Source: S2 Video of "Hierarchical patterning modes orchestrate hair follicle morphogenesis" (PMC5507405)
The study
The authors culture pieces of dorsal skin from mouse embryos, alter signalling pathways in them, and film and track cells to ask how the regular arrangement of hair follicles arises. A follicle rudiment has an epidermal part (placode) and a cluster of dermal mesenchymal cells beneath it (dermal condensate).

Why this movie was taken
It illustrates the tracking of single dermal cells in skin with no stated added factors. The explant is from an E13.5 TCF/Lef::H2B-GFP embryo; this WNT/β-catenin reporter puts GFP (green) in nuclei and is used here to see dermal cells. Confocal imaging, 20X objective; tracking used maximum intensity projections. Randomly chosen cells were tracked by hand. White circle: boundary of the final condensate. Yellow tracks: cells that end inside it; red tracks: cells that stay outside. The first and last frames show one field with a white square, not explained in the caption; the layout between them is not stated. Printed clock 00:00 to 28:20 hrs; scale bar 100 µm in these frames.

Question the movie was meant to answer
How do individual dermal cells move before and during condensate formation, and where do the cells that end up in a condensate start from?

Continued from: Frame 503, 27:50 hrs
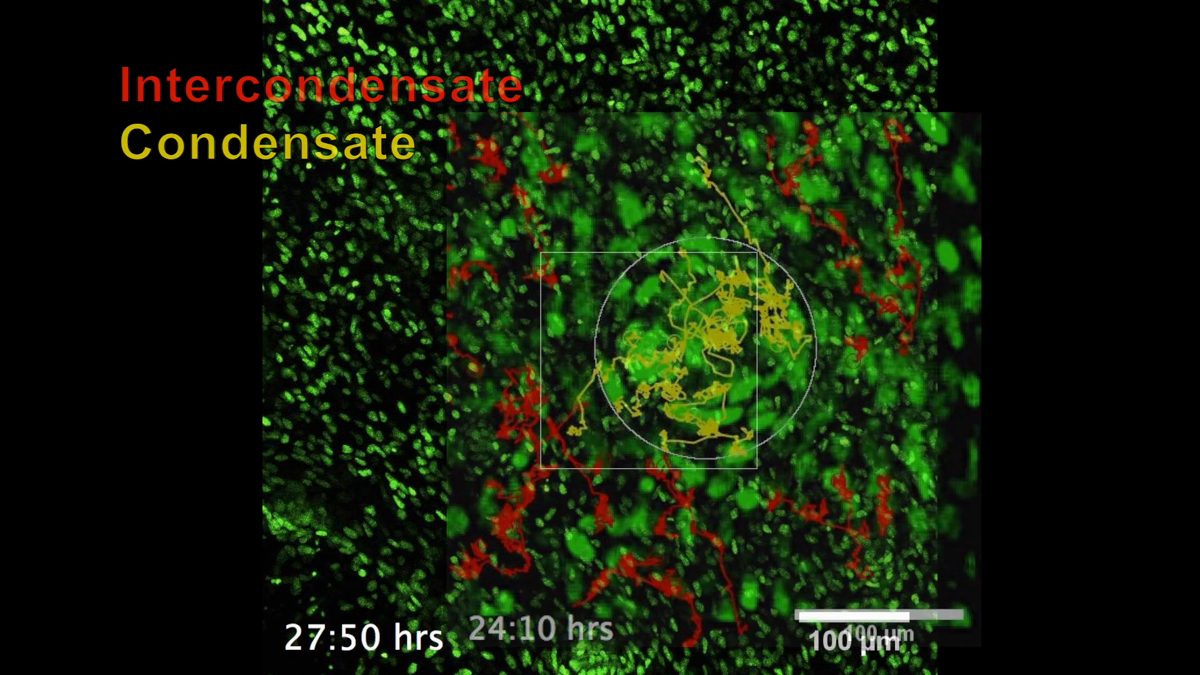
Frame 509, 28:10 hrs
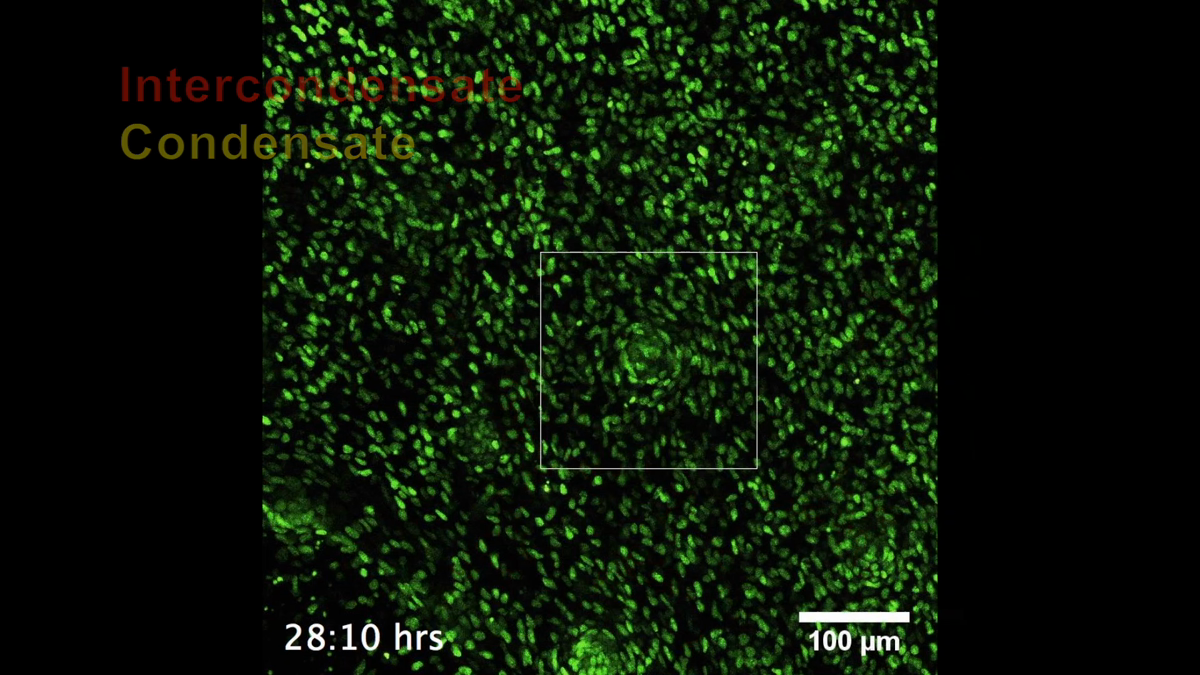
The dermis has now become patterned: with the wide field back, a rounded cluster sits near the middle of the square, where no cluster stood in the first hours. It is about 70 µm across, and its outer nuclei curve around the centre in rings, which supports the wrapped outer layer proposed earlier. The tracked view maps onto the middle of the square, so this is the condensate whose cells were followed.

Other crowded patches have formed along the lower edge, at lower left and at lower right, about 270 to 350 µm away, with a fainter one closer at lower left, perhaps younger or at another depth. Local capture of wandering cells is therefore probably happening at several separate sites. Abundant nuclei remain between them, so gathering has not emptied the dermis.

H2B-GFP signal averages nearly twice as high in the central cluster as in the dermis just around it, and its nuclei are brighter than their immediate neighbours, though no brighter than the brightest cells elsewhere. Nuclei overlapping in projection must account for some of this, so it may reflect packing as much as stronger or longer WNT response. Twenty minutes brings no further clear reorganisation; the new visibility comes from the returning wide view.

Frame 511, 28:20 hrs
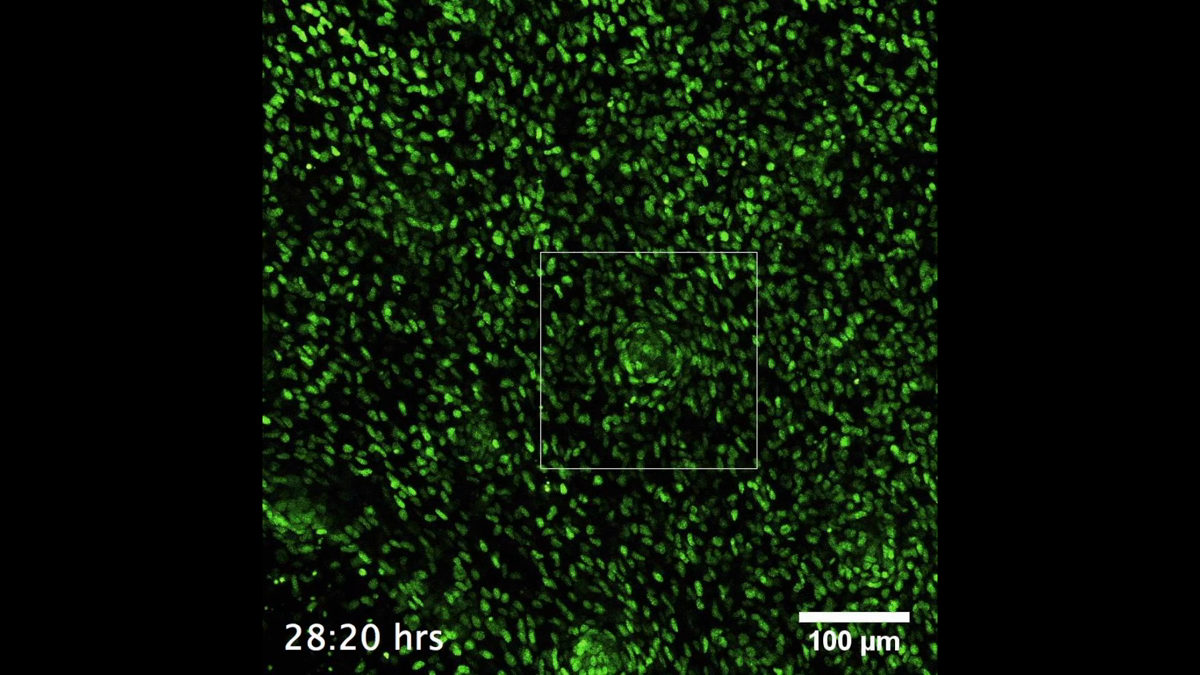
The patterned dermis holds steady over these last ten minutes: the central condensate keeps its size and its curved outer nuclei, and the crowded patches at the lower edge, lower left and lower right stay put. Most nuclei shift by less than their own length, as expected of cells crawling in bursts over hours, so a short interval like this cannot show whether condensation is finished.

Two hazier, slightly crowded areas toward the upper left and upper right, about 230 to 245 µm from the central cluster, may be further condensates that are younger or lie deeper; overlap in projection could also produce them. If they are real, condensates are arising on several sides of the tracked one, as expected of an array in which each captures cells locally. The dermis between them remains well populated. The movie supports local capture, but it shows neither the attractant nor the adhesion molecules, so FGF20 signalling and cell adhesion remain inferences.

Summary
Individually crawling mesenchymal cells turn an apparently unpatterned dermis into separate condensates. At 00:00, WNT-reporter nuclei are spread throughout with no follicle-sized cluster. Tracking starts near 03:40 on the printed clock, and its own clock counts from there. On that clock, cells wander in bursts until about 06:00, with brief inward runs that do not predict fate. Between 06:00 and 08:10, several future members step toward one centre, each at its own time. Nuclear cover of the inner half of the circle rises from about 0.2 at 01:00 to 0.5 by 08:10 and 0.7 by 13:00, while the surrounding ring falls from its peak of 0.36 to about 0.25. Two outside recruits cross the boundary and are well inside by about 12:50. Members then keep swapping places but end inside, while intercondensate cells travel comparable or longer distances without joining. By 28:20 on the printed clock, a rounded cluster about 70 µm across, brighter than the dermis just around it, sits in the square, with other patches elsewhere and many cells between. Short-range attraction plus growing adhesion probably explains this; in other work, placode FGF20 promotes such gathering and outlying cells migrate inward directionally (PMC6107334). The movie shows neither signal nor adhesion.

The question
Partly answered. Early on, future members and intercondensate cells both wander with little persistence (07:20 frame). Members then gain ground inward in unsynchronised bursts, while other cells remain as motile but gain no lasting inward position (15:00 and 23:00). Nine of eleven tracked members start inside or at the final boundary; two come from outside, about 50 and 55 µm from its centre, less than one condensate diameter (about 66 µm). Origin is therefore mainly local, with short-range recruitment. The limits are one condensate, eleven tracked members, hand tracking in projection, and groups defined by endpoint, which can make chance runs look directed. Matching nuclei between the two views shows that the enlarged view's 100 µm bar spans only about 50 µm, so distances should be taken from the wide field.

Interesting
1. The condensate seems fluid. Central members leave and return (tracking 13:20–15:30), a rim member creeps out and comes back (19:10–21:00), and one right-hand member crosses from the right rim over the top to the left of the centre, about half the diameter, between 20:10 and 22:40. Adhesions may break and re-form under continuing attraction. Fairly sure of the mixing, less of its cause, since depth is lost. Test: 3D tracking with membrane labels, then perturbing adhesion or actomyosin after condensation.

2. Slim nuclei curve around the cluster, clearest at 28:20. An outer layer may wrap and confine the core, or compression may simply align cells. Fairly sure of the arrangement, unsure of its cause. Test: 3D nuclear orientation over time, matrix and condensate-marker staining, and laser cuts at the rim.

3. An intercondensate cell runs to the lower-left edge late (by 23:20 tracking) but stays outside. The cluster may be full, or the cell may lack attractant response or adhesion. Low confidence from one cell, which might have joined later. Test: longer imaging with a condensate-fate reporter, and FGF-receptor mosaic cells challenged with FGF beads.

4. Cells outside the forming cluster divide: two untracked ones (tracking 01:40–02:10 and 04:00–04:20) and one tracked intercondensate cell (about 14:50). In other work condensate cells leave the cell cycle (PMC6107334). Sure of the divisions, but they were not counted inside and outside. Test: a cell-cycle reporter with division counts in both zones.

